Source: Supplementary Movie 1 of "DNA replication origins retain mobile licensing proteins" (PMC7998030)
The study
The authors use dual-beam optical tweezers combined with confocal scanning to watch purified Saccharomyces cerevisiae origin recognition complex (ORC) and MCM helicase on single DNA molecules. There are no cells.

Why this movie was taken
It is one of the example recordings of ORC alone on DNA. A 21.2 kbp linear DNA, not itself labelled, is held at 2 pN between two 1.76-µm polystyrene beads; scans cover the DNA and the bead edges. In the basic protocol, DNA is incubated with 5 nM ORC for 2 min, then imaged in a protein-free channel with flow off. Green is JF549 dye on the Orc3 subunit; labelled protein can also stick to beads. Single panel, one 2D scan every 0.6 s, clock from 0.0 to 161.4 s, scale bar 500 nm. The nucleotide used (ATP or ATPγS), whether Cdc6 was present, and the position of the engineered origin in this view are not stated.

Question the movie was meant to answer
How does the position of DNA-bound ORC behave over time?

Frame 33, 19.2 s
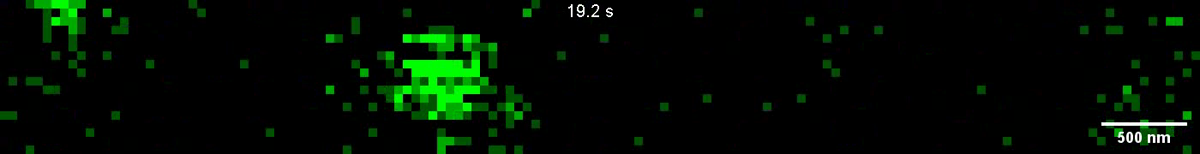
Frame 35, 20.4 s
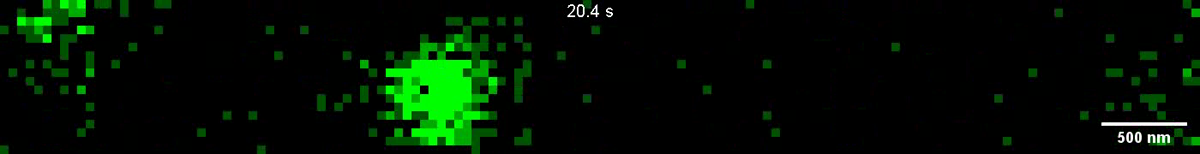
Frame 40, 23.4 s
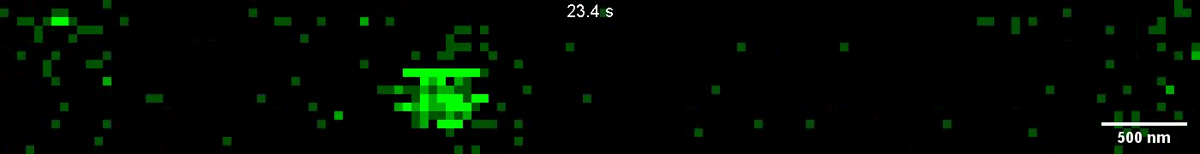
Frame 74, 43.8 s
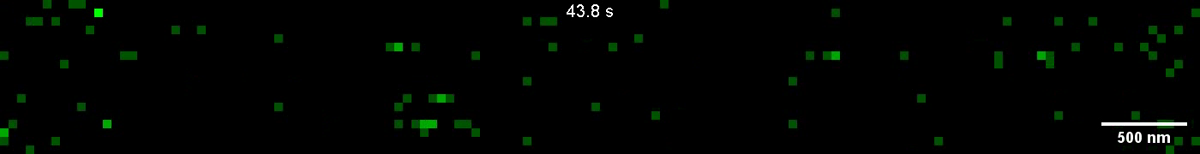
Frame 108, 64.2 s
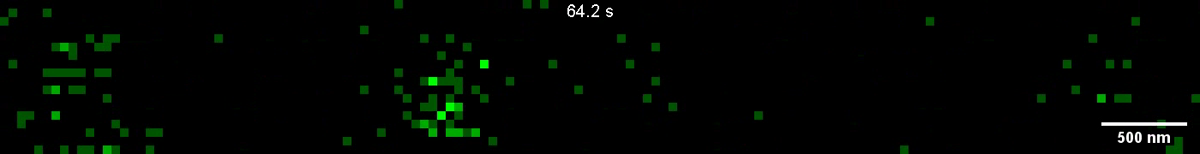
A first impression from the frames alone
ORC site goes almost dark for about 9 s, then lights up again at the same place. Frames: the Orc3 signal nearly vanishes between 40.2 and 40.8 s, a few counts remain at the site (41.4, 43.8 s), and signal returns by 49.8 s within about 50 nm. Established: organic dyes can enter long dark or dim states, and DNA-binding proteins can be recaptured at a preferred sequence. Inference: a reversible dim dye state on a retained ORC is likeliest. Exact replacement by another ORC, or rebinding of the same one, would mean that the site itself recaptures ORC. The gap matters because lifetimes scored from the first disappearance would be much too short.

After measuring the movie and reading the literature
Bound ORC dims nine seconds, returns much fainter
In one recording, a glowing protein at one spot on DNA nearly went out for nine seconds, kept a faint glow, then came back at the same spot about four times fainter for nearly two minutes, which is most simply read as dye behaviour on protein that stayed put, though no test of the cause is available.

Untested first: the cause. This paper offers no dark-state control on fixed JF549 protein and no second colour on ORC, and I have one event. The dimming and return are real, in 1 of 3 JF549-ORC movies.

I rebuilt photon counts and corrected for the display ceiling. The focus runs at about 309 counts per scan, steps to 174 at frame 39, to 8 at frame 69, up to 38 at frame 84, and goes out at frame 261. The first step moves the centre by 31 +/- 3 nm, so two labelled ORCs were probably there at first. The 174 level fits one: Movie 2 has a median of 178.

The first reader missed that the light does not recover. It returns at 22% and stays there for 106 s. During the gap the site is not empty: 125 counts against 19-30 in 8 control boxes. This is not left behind by every lost ORC: in Movie 2 the last position falls to 1.48 counts per scan, below its level while the molecule was elsewhere (2.45). Laser, focus and file faults are excluded.

The simplest account is that labelled ORC stayed and its dye passed through a nearly dark state into a dim one. A new ORC should be about full brightness, and none is seen arriving. That part of the first reader's inference is supported; sameness of the dye is inferred. Some measurements pull the other way. The residual lies 35 nm from the bright spot along the DNA, and the dim spot 19 nm across it, each near 2.5-3 standard errors. Scans 64-67 rise by about 48 counts, close to the dim level (p = 0.012, chosen after the fact), as if a second weak emitter had switched on early. The other 2 JF549-ORC movies show no return. So a second retained emitter, or recapture beside one, remains possible.

In the paper no return is described in the passages found. Fig. 2c example 1 probably plots this molecule: my calibrated, flipped positions are 14.30 then 14.19 kbp, with a step at 22.8 s and last bright scan at 40.2 s, and the trace shows the same. The flip is my assumption. If right, the published track stops at the first disappearance. This does not overturn the short lifetimes: those used single-ORC foci, and fast loss was also seen with the laser off between measurements.

Blinking of a closely related HaloTag dye is known (PMC11301680), so this is an ordinary kind of event. What is left is one example and a practical lesson: measure dark and dim states on dCas9-JF549, and track past the first loss.

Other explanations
1. A second retained fluorophore (the first-lost ORC's dye, or a weak contaminant) supplies the residual and/or dim light; about 11%. For: two starting levels; residual position between the two estimated emitters (50.1 and 51.5 px); rise of 48 counts at frames 64-67, similar to the dim level. Against: dim phase lies at the second emitter along the DNA; the rise is post hoc.
2. A different JF549-ORC binds; about 4%. For: the position fits the origin (6.9-7.0 kbp; HtH at 6.7). Against: protein-free channel by the basic protocol, no approaching focus in the kymograph, 22% brightness.
3. The same ORC leaves and is recaptured; about 4%. Against: residual throughout, and the dye would still have to change. Not excluded if another emitter gives the residual.
4. Laser, focus or file artefact; about 1%: flat background, unchanged width, no duplicates.

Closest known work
Nearest: PMC11301680 (passages opened): HaloTag-TMR, a close relative of JF549, switches repeatedly between bright and dark states. Same tag and dye family; differs in live E. coli and no lasting dim return in the passages read. Left as new: one JF549-ORC example with a 9-s near-dark then 106-s dim phase, in a movie whose plotted track probably ends before it.
PMC7536177 (passages): long off-times and multi-second blinking, including photoactivatable JF549; different dye form and illumination.
PMC8154212 (passages): JF549 bleaches with an emission shift; bulk, no single-molecule sequence.
PMC11543600 (passages): dimmer photoconverted forms of other dyes, with a warning for particle tracking.
PMC10593741 (passages): same group's later ORC work; lifetimes to signal loss, gaps closed up to 1.8 s, too short for 9 s; uses JF646-ORC.
PMC8828053, PMC10372627, PMC12541460 (openings only): ORC site switching, a different question.

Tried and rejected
Laser dropout, defocus, duplicated frames. Full-brightness recovery: only 22%. Residual as plain background: 125 against 19-30 counts. Residual as something every lost ORC leaves: absent in Movie 2 (one box near the bead was high in a check at 32 against 14-28, and falls off with distance from the bead). Movie 3 weak green excess: drops when red ends, maximum per scan equals neighbour, not used. Supp. Fig. 7e red trace as this molecule: position does not fit. Undecided: which emitter gives the residual, and whether frames 64-67 are a real extra state.

